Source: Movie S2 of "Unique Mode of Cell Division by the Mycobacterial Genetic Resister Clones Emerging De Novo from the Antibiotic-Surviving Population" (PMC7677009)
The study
The authors keep liquid cultures of Mycobacterium smegmatis (strain mc2 155) in rifampicin or moxifloxacin for up to 120 h, sample them at intervals, count colony-forming units, and examine the cells by electron, fluorescence and live-cell microscopy.

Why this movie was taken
It follows individual cells from a culture exposed to 2× the minimum bactericidal concentration (MBC) of rifampicin; a companion movie uses 10× MBC. The caption says the cells come from 90 h of exposure, the main text says 96 h. Imaging is label-free differential interference contrast (DIC, grey), single panel, with no fluorescent marker. By the general method, cells sit on an agarose pad made with spent drug-containing medium at 37°C, under a 100× objective, with one image every 10 min; the 2× MBC setup is not described separately. A clock is printed top right, starting at 00:00 (probably h:min). Scale bar 5 µm. Some late frames are corrupted, with coloured blocks that are file damage, not signal.

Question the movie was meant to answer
Do cells from this rifampicin-exposed culture grow and divide, and if so, how and at what intervals?

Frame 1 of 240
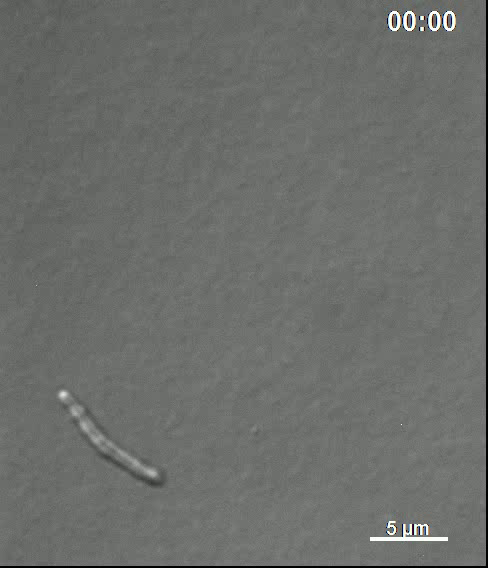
A single *Mycobacterium smegmatis* rod, taken from a culture held for about four days in rifampicin at twice the bactericidal concentration, is the only cell in this field. Cells that later bud off and stay in contact with it will be its descendants, but the pad may hold other founders out of view. Rifampicin binds the β subunit of RNA polymerase (RpoB) and blocks transcript elongation just after initiation, starving the cell of new mRNA and, in time, of the proteins needed for growth. In drug-free cultures, mycobacteria extend by inserting new wall at their poles, usually faster at the old pole, then divide by an FtsZ-directed septum near mid-cell and often separate with a sudden snap. The movie asks whether a survivor can resume that cycle, where it places its septa and how often.

The cell is intact and gently curved, about 9 µm long, somewhat longer than the few micrometres typical of unstressed cells. That suggests elongation has outpaced division, though it could also be a cell close to dividing. Its interior is uneven, with a refractile tip and a bead-like segment behind it at one end. These may be storage inclusions, condensed cytoplasm or an off-centre septum; DIC cannot distinguish them. One frame cannot show whether the cell is growing, dormant, resistant or dying.

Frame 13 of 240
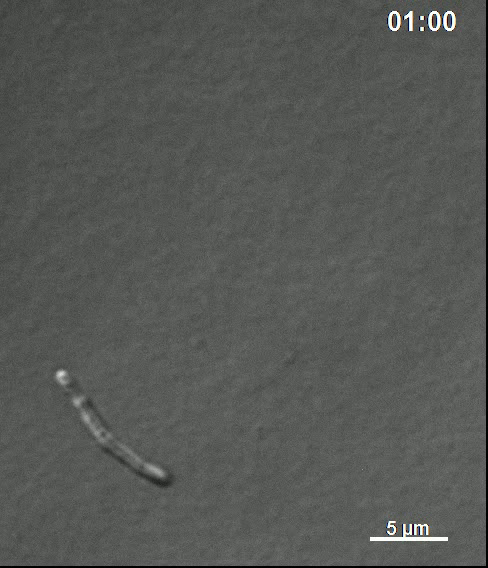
The survivor is elongating, so it is not dormant: end to end it goes from about 9 to a little over 10 µm in the first hour, a gain of roughly 15% that builds steadily. It must still be making wall and membrane, which implies that some transcription and translation persist or have resumed. Whether that reflects an altered RpoB, reduced drug uptake or drug inactivation, or less active rifampicin on the pad, this movie cannot say.

Measured from the mid-cell bend, the end with the refractile tip appears to gain more length than the other, and the tip moves away from the bead behind it. That fits the unequal polar growth known in mycobacteria, though focus changes make the split approximate. The segment between tip and bead now looks thinner and darker, possibly a constriction near the pole or simply a region of different refractive index. Nothing has separated, so the cell has grown without dividing.

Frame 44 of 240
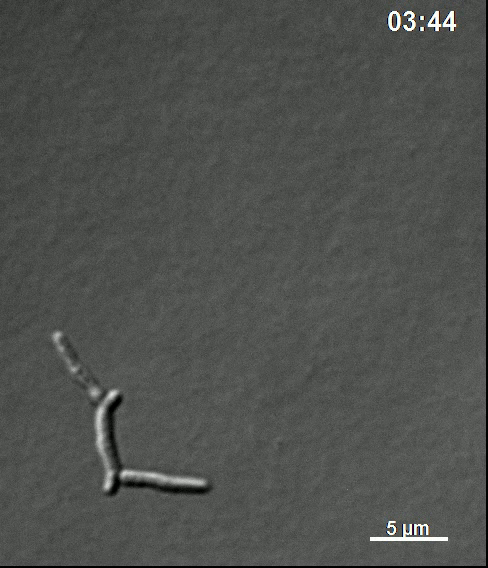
The survivor divides into three daughters, so it has resumed septation and cell separation as well as growth. It first reached about 12 µm, then folded sharply within about 20 min (02:21 to 02:41). The fold near its old mid-cell bend halves the longer part, and a shallower one forms beside the bead. So sudden a V fits the known *M. smegmatis* mechanism, in which the outer wall fractures over a finished septum. Two separations so close together suggest that the parent was already multiseptate.

The middle daughter lengthens from about 4.6 to 6.7 µm, and its ends push past both neighbours, so both poles made by the divisions probably grow. The outer daughter also lengthens, from about 4.6 to nearly 6 µm. The third, thinner and granular, still elongates, which argues against death; its texture may reflect inclusions or focus.

Correcting the last note, the thin stretch was a growing daughter compartment, with the division site at the bead.

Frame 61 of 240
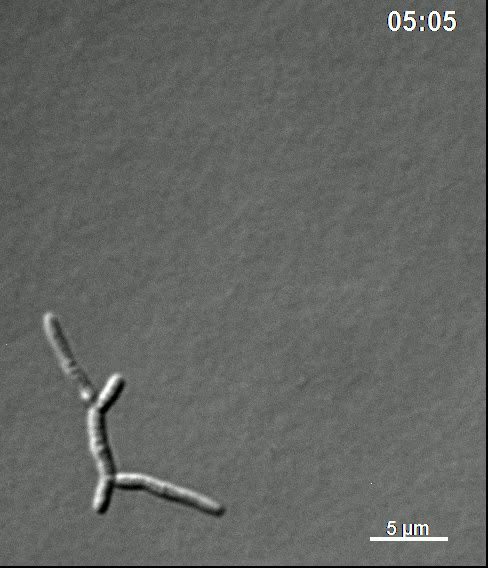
The three daughters keep elongating without visibly separating again, so wall growth is currently running ahead of division. Between 03:44 and 05:05 the middle daughter lengthens most, from about 6.7 to 9.4 µm; the outer one goes from about 6 to 7.3 µm, and the granular one from about 4.7 to 6 µm.

The middle daughter shows where new wall goes: the stretch between its two neighbours stays near 4.4 µm, while each free arm roughly doubles, from about 1.3 to 2.5 µm. This fits insertion at the poles. Both poles were made by the founder's division, and each has gained about 1 µm per hour since then, so neither shows a long lag. That is unusually early: in drug-free *M. smegmatis* a new pole typically creeps for about 3 h before it takes off (PMC6978421). The arms lengthen gradually rather than folding suddenly, so their angles are probably bends against neighbouring cells.

The granular daughter keeps its bead at the inner pole. Its far half looks smoother, but that could be a change of focus; its elongation is the better sign of life. Faint crossbands in all three cells could be early septa, though they sharpen mainly in the last frame, as image contrast changes.

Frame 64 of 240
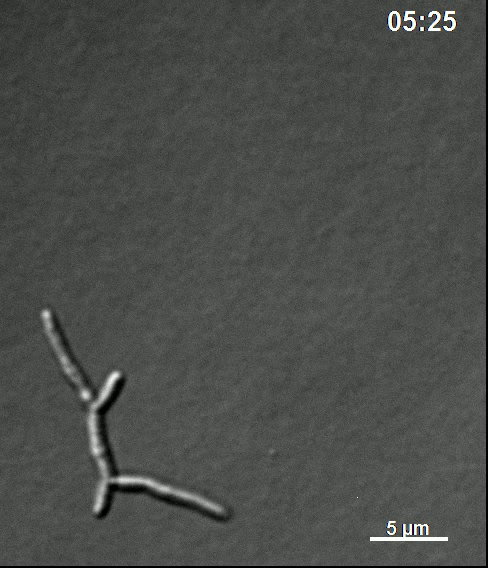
The three daughters keep growing without separating, so the survivor's progeny are still adding wall ahead of their next division. Over these 20 min (05:05 to 05:25) the free tips of the outer and granular daughters advance by roughly 0.2-0.5 µm, and the middle daughter's two arms change by 0.2 µm or less. The shift in focus blurs these ends, so the gains are approximate, but they are compatible with the earlier pace and with polar insertion.

The middle daughter keeps a bright mark close to the midpoint of its whole length, at the same place despite the new focal plane, so it is a real structure. It could be a septum or an inclusion, and nothing here separates the two. The crossbands in the outer and granular daughters fade or change form with focus, so they cannot be read as septa or used to exclude them. The granular daughter's texture changes with focus too; its continued elongation is what argues that it is alive.

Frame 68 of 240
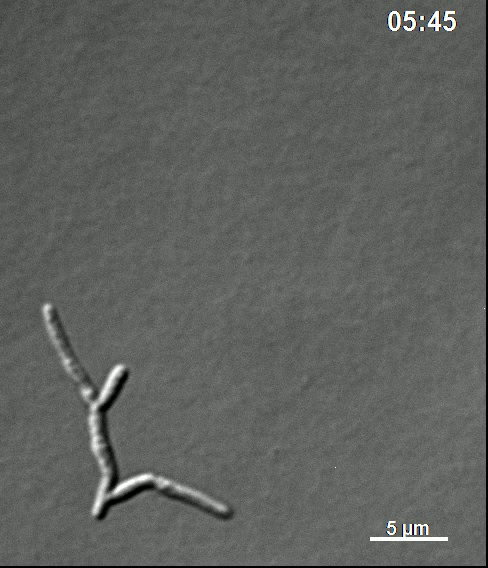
The outer daughter has probably divided, the first division of this generation in view. Between 05:25 and 05:45 its gentle bend sharpens from about 20° to nearly 50°, and a notch with a bright band forms at the hinge. Overall length changes little, so this sudden fold fits separation over a finished septum rather than growth. The products are unequal, about 3 µm on the inner side and 5 µm on the outer, and still touch at the hinge. Its birth at 02:21-02:41 gives an interval of roughly 3 h, near the usual doubling time of drug-free *M. smegmatis* in rich medium.

The fold slides the inner product's end about 1 µm along the middle daughter's arm, so that contact no longer marks where wall is added. The middle daughter's other arm extends by roughly 0.4 µm, yet this longer sister has not visibly separated, so division is asynchronous. The granular daughter changes little. The faint crossband at 05:25 evidently did not rule out a septum in the outer daughter.

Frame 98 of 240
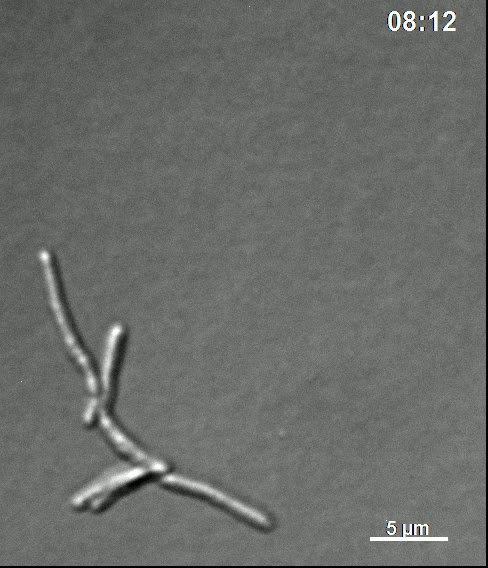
The middle daughter has now probably divided too. Within 20 min of its sister's fold (05:45-06:05), its lower part swings into a hairpin and lies alongside the outer daughter's inner product, giving a roughly parallel pair. So abrupt a fold fits snapping over a finished septum and gives an interval of about 3-3.7 h. The fold lies near the old lower bend, about two-thirds along the cell and away from the bright midpoint mark, so the split is unequal and that mark was probably not this division site.

The outer daughter's products are now offset at their hinge, which strengthens the case for its division. At least five cells are present, and growth continues: the outermost lengthens from about 5 to 7.5 µm, while the middle daughter's upper arm extends from about 3 to 5 µm and the adjoining stretch changes little, as polar growth predicts.

The granular daughter reaches at least 9 µm without a clear fold. A short stub emerging beside its inner end by 08:12 could be its growing pole or a small division product.

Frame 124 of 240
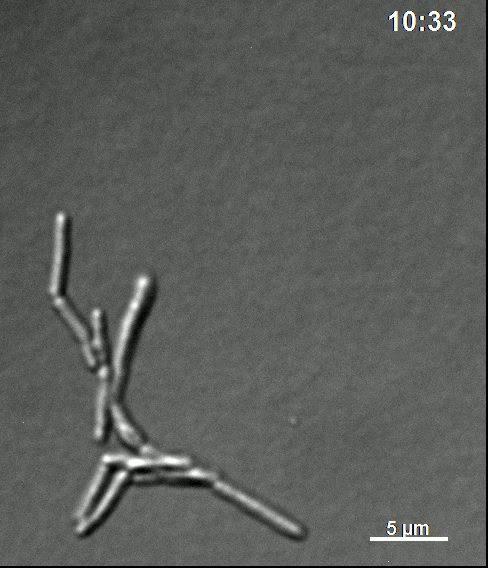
The granular daughter, long the laggard, now divides, so all three branches of the survivor's family are reproducing. An offset appears about midway along it by 08:32, and by 09:12 two stubs overlap there, as expected if both new poles grow. The outer product folds sharply between 09:12 and 09:32, giving two segments of about 5 µm by 10:33. Two separations an hour apart suggest septa accumulated while separation lagged, as in the founder. Its first clear division comes roughly 6 h after birth, unless the earlier stub marked one; that stub now reaches about 4 µm, so it is growing.

The outermost cell also kinks, probably dividing between 08:52 and 09:32, about 3-4 h after birth. The hairpin pair bends into nested Vs, one limb by 09:12 and the other by 09:53. Division is likely, though the neighbours may be bending each other. The middle daughter's upper arm lengthens from about 5.5 to nearly 9 µm without a clear fold. At least seven or eight cells are present, with intervals differing markedly between sisters.

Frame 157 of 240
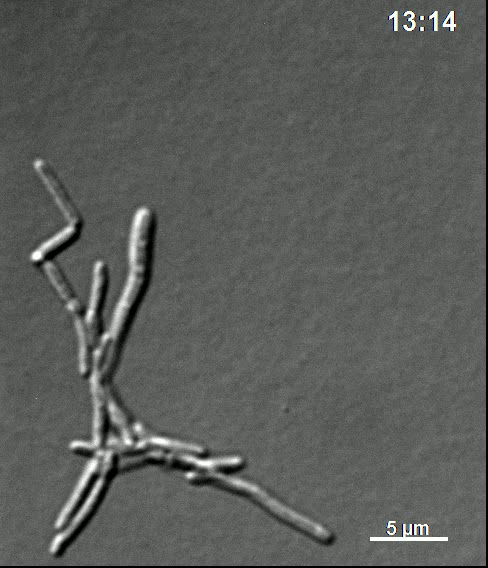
The once-slow granular branch now divides on a shorter interval. Its outermost cell, about 5 µm long at 10:33, grows to about 6 µm and then folds sharply between 11:54 and 12:14, about 2.5-3 h after birth, into segments of roughly 3.5 and 4.5 µm by 13:14. Its sister bends more gradually at a bright knob, a clear hinge by 12:14. That may be a finished septum, but no pole is exposed there. The earlier 6 h delay was therefore not inherited as permanently slow division.

Elsewhere, new poles grow past one another. The outermost cell of the other branch and its inner neighbour now overlap, and a pole protrudes beyond the hairpin's hinge by 13:14, favouring division over mere bending at both places. Deeper in the granular branch, a new tip slides along the middle daughter's arm.

That arm behaves differently. It lengthens from about 9 to nearly 12 µm and bends gradually from about 11:00, without a snap, and its outer part becomes clearly wider while the rods beside it keep their width. Widening beside a growing tip suggests that wall building there is no longer confined as tightly as in its relatives, perhaps with a septum failing to finish; faint crossbands appear in the widened part. The outermost cell reaches about 10 µm without an obvious fold, so division remains asynchronous among about ten to twelve cells.

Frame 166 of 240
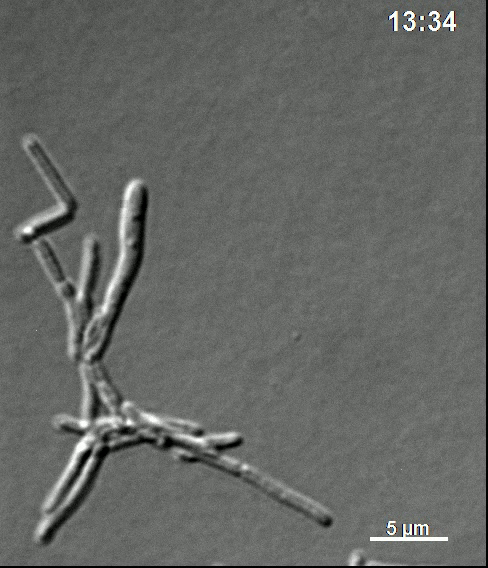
The family spends this single 20 min step (13:14-13:34) adding wall without a clear new separation. The middle daughter's upper arm gains roughly 0.5 µm, to about 12 µm, and its kink has not sharpened, so any septa inside it have not led to a snap. The newer tip lying along its base advances slightly, consistent with polar growth. In the granular branch, the outermost cell lengthens by about 0.5 µm at a nearly fixed fold, as expected for a cell growing after division.

At the other end of the family, the outermost cell loses its gentle bend and becomes nearly straight. A bend that reverses is not a completed wall fracture. It lay, however, at about the place where a bright mark now shows, so the cell may be flexing at a developing septum that still holds the two halves together. Focus has changed too, so the mark alone does not prove this.

The rod newly visible at the field's edge arrives as the field shifts, so it should not be counted as a descendant.

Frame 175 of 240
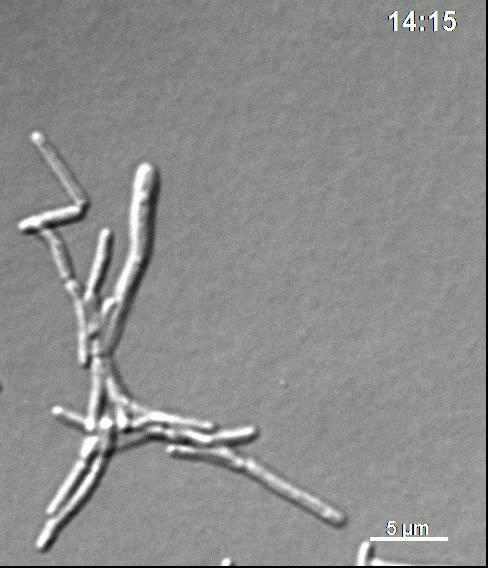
The family keeps adding wall over these 40 min, but no new separation is clear. In the granular branch, the outermost cell lengthens from about 5 to 5.5 µm. Its sister gains a similar amount, and its free end now projects further past the next cell, supporting separation and polar growth there. Their fold closes from about 90° to 70°, probably because growing neighbours push on it.

The middle daughter's upper arm reaches about 12 µm, the founder's length before it divided, with its kink little changed. A line across its base persists despite focus changes, so it may already be separate from the adjoining stretch. Beside it, the newer tip advances about 0.5 µm.

At the family's far end, the outermost cell bends again, gradually and by only about 15-20°. The hinge lies at the bright mark, which survives the change in focus and is now a stronger septum candidate. The bend lacks the sharpness of earlier snaps, so division remains unconfirmed.

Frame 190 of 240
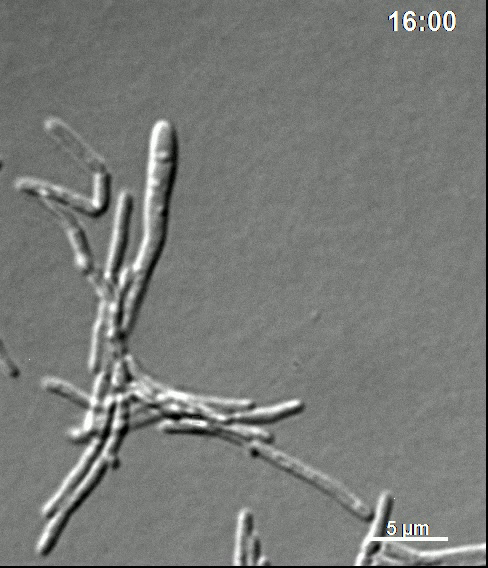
The family returns to dividing, after the quiet hour before. At the far end, the doubtful hinge was a real division: a new pole clears it by 15:19 and projects about 1 µm past it by 16:00, while the outer product lengthens from about 7 to 8.5 µm. The bright mark was therefore probably the septum, and the interval is roughly 5-6 h. One hairpin limb also folds sharply by 15:19 and leaves a small knob at the bend, probably a third separation site.

In the granular branch, the outermost cell stays straight to about 6 µm, then folds sharply between 15:19 and 16:00 into segments of roughly 4.5 and 2.5 µm. This repeats an interval of 3-4 h and an unequal split.

The middle daughter's upper arm still does not fold at about 14 µm, and it is now roughly twice as wide as the rods beside it. A crossband lies about 2 µm from its tip, with fainter marks farther along. These could be a series of septa or inclusions, and focus has also changed. Not folding does not settle it, because drug-free *M. smegmatis* sometimes separates straight, without a V (PMC4999543).

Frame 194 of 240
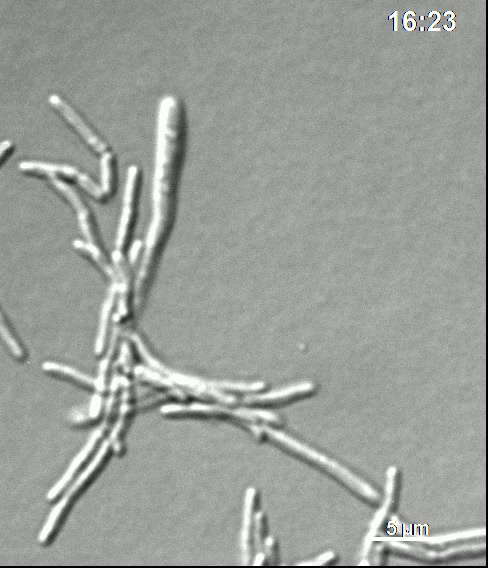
The granular branch finally exposes two poles at a hinge it has carried for hours. The bright knob in its inner cell, a hinge since about 12:14, still joined a nearly continuous, bent line at 16:00. By 16:23 a blunt pole at that site projects about 1-1.5 µm sideways, and the adjoining cell runs past it. This offset within 23 min is too large for tip growth at the pace seen here, so it fits one product slipping past the other. The septum may have been complete since the hinge formed, with the poles held end to end, or it may have broken only now, so this is probably the late end of the earlier division rather than a new cycle. The resulting Y shape could suggest true branching, but two overlapping poles explain it better.

Elsewhere growth is slight. The middle daughter's upper arm gains perhaps 0.3 µm and still does not fold. Its crossband stays about 2 µm from the tip despite the focus change, so it is a real structure, but that does not show whether it is a septum or an inclusion. The arm stays much wider than rods lying parallel to it, and has been so through several focal planes, so it is probably swollen.

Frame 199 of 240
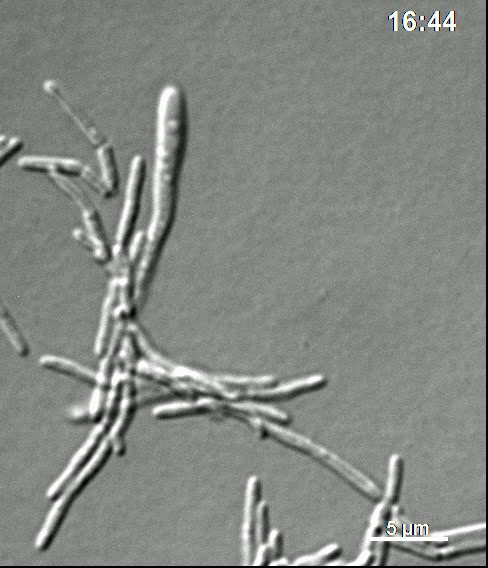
The granular branch probably completes another division as the family spreads outward. The sister of its outermost cell had kinked slightly by 16:23; by 16:44 its outer part of about 4 µm ends bluntly and a thinner-looking inner part of about 2.5 µm continues from an offset. That fits another unequal separation, roughly 4-4.5 h after this cell's birth. Elsewhere free tips advance about 0.3-0.7 µm in 21 min while the crowded centre barely moves. Tips in the groups entering from the field edge move similarly, so regrowth is probably not confined to this founder.

At the far end, one more separation is possible. The gently arched rod beside the outermost product becomes a shallow chevron, with its dark edge interrupted at the bend and segments of about 4 and 5 µm. Without an offset, crowding could also have bent it.

The pale, thin cells of the granular branch are not good evidence of lysis; those lying along the DIC shear direction lose contrast as focus changes, and the long far-end cell fades similarly.

The middle daughter's thick upper arm still does not fold. Its crossband now looks like one of a row of round beads, so inclusions are at least as likely as septa.

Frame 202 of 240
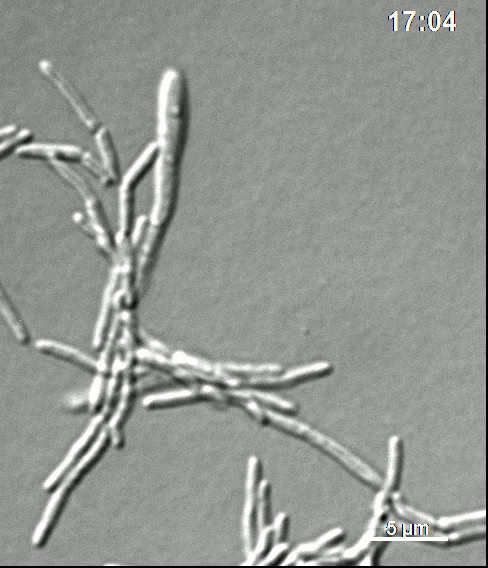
One more cell probably divides within this 20 min step, so separation continues inside the crowd as free tips grow. The straight rod beside the middle daughter's thick arm folds by about 40° partway along, making visible segments of roughly 3 and 3.5 µm, and its outer half swings onto the arm. Such a sharp hinge, after perhaps 0.5 µm of growth, fits wall fracture over a finished septum. At the family's centre, the curved cell bridging the two main bundles seems to meet the upright bundle at a corner, but part of its arc is lost in overlap and defocus, so a second division there cannot be claimed.

The far-end chevron gains about 0.5 µm at each tip, but its angle barely changes, so its division remains unconfirmed. In the granular branch, the palest rod advances about 0.5 µm and regains contrast, further evidence against lysis. The thick arm gains only 0.2-0.3 µm and still does not fold.

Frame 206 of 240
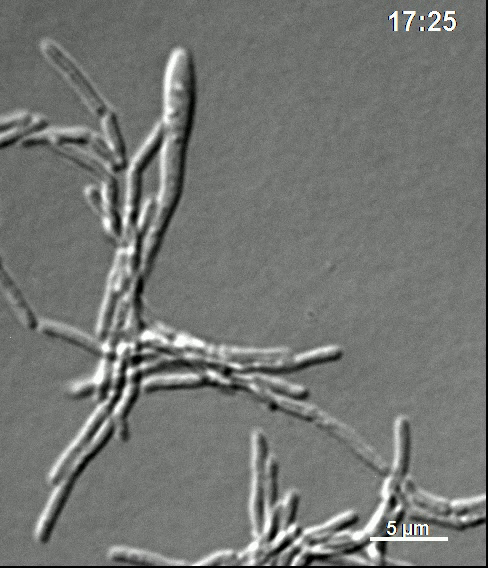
The family keeps spreading by polar growth, and one more separation is likely in the granular branch. A smoothly curved inner cell there becomes a clear elbow, its bend sharpening from roughly 30° to 50-60°, while the short cell beside it swings into line with the part below the bend. A hinge this abrupt fits wall fracture over a finished septum, but the crowd may have forced both movements and no new pole is exposed.

After allowing for field drift, free tips advance about 0.3-0.7 µm in 21 min, including both cells at the lower ends of the upright bundle. The slender rod beside the thick arm keeps its fold, which supports its earlier division.

The thick arm has almost stopped: relative to the pad its tip gains 0.2 µm at most, after averaging nearly 1 µm per hour from 14:15 to 17:04. It still does not fold, its outline is intact, and its row of small bodies remains more consistent with inclusions than with a single septum. A wide cell that stops extending while its neighbours grow suggests a fault of its own rather than a change in the pad.

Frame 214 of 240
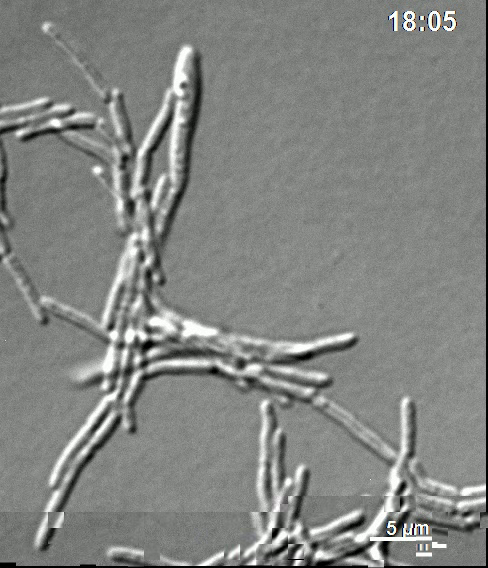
The family keeps separating and pushing new poles past one another, so its crowded bundles loosen as they grow. A blunt pole absent at 17:25 emerges beside the upright bundle, near the base of the thick arm, by 17:45. This fits a cell freed by septum fracture and then sliding, though growth from beneath the crowd is possible. In the granular branch, the cell below the outermost one lengthens from about 3.5 to 4.4 µm and its pole passes the hinge, confirming their separation. The long far-end cell now shows a distinct junction, with about 6 µm beyond it, so it has probably divided too.

The thick arm makes no measurable gain, while the rod beside it slides nearly 2 µm along it; growth and division remain uneven among relatives. Two parallel rods in the granular branch fade to threads together by 18:05, pointing to focus rather than lysis.

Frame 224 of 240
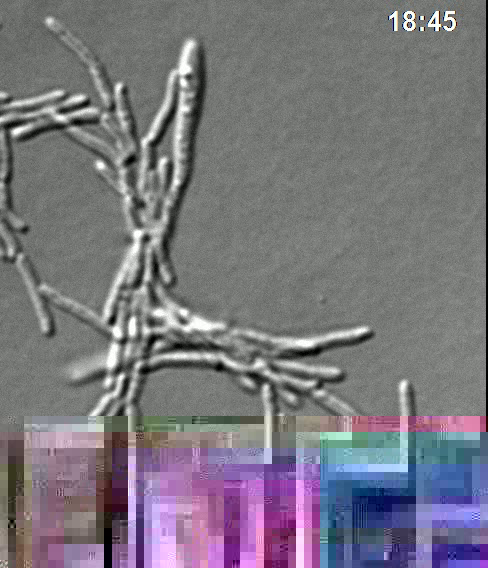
The family still couples polar growth to division, and the granular branch may be completing another cycle. Its outermost cell, born as a product of about 4.5 µm at 15:19-16:00, is a straight 7 µm thread at 18:05 and stays straight to 18:25. By 18:45 it is nearly 8 µm long with a bend of about 20°, where its contrast changes abruptly, leaving roughly 5 µm outside and 3 µm inside. That could be another unequal separation after about 2.5-3.5 h, but the bend is shallow, no pole is exposed, and neighbouring rods are growing up against the inner part and could be pushing it. Both faded threads regain thickness, supporting focus rather than lysis.

After allowing for drift, the rod beside the thick arm and the recently freed pole at its base advance about 0.7-1 µm, as do free tips of the central bundle. The thick arm again gains nothing measurable, so its stall is lasting.

In the neighbouring group, a stub of about 1 µm swings out and another pole slides roughly 2 µm past its contact with this family's projecting rod, probably after septum fracture. File damage hides the lower cells, so their fate is unknown.

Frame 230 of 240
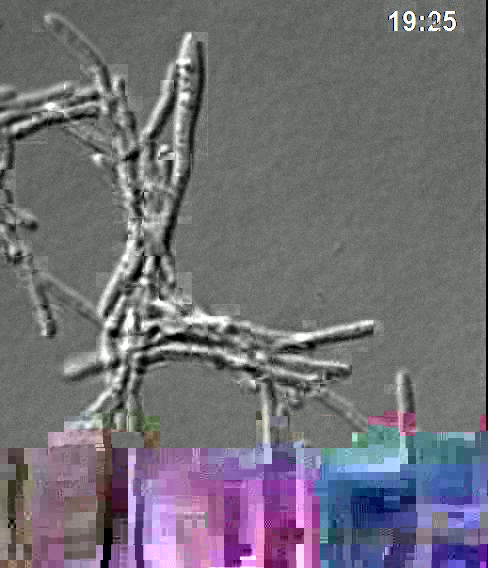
The family is probably still extending at its free tips, but I see no separation I would count in these 40 min, because file damage now mixes older image blocks into the cells. After allowing for an upward field drift of about 0.5 µm, one free tip of the central bundle and the lower tip of the neighbouring group each advance by roughly 0.5 µm, while the bundle's uppermost tip hardly moves. That fits polar growth that is still uneven among relatives. The thick arm moves only with the drift, so its stall continues even though its outline stays intact and its row of bodies persists.

In the granular branch, the outermost cell bends further near its earlier kink, to roughly 35°, and the part beyond it is perhaps 0.5-1 µm longer and bowed into a smooth arc. The deepening bend is compatible with division, but bowing shows that the cell is also being pushed, and without an exposed pole septum fracture there remains unconfirmed. Broken edges and beaded textures inside the crowd coincide with damaged blocks, so they are not evidence of new septa or lysis.

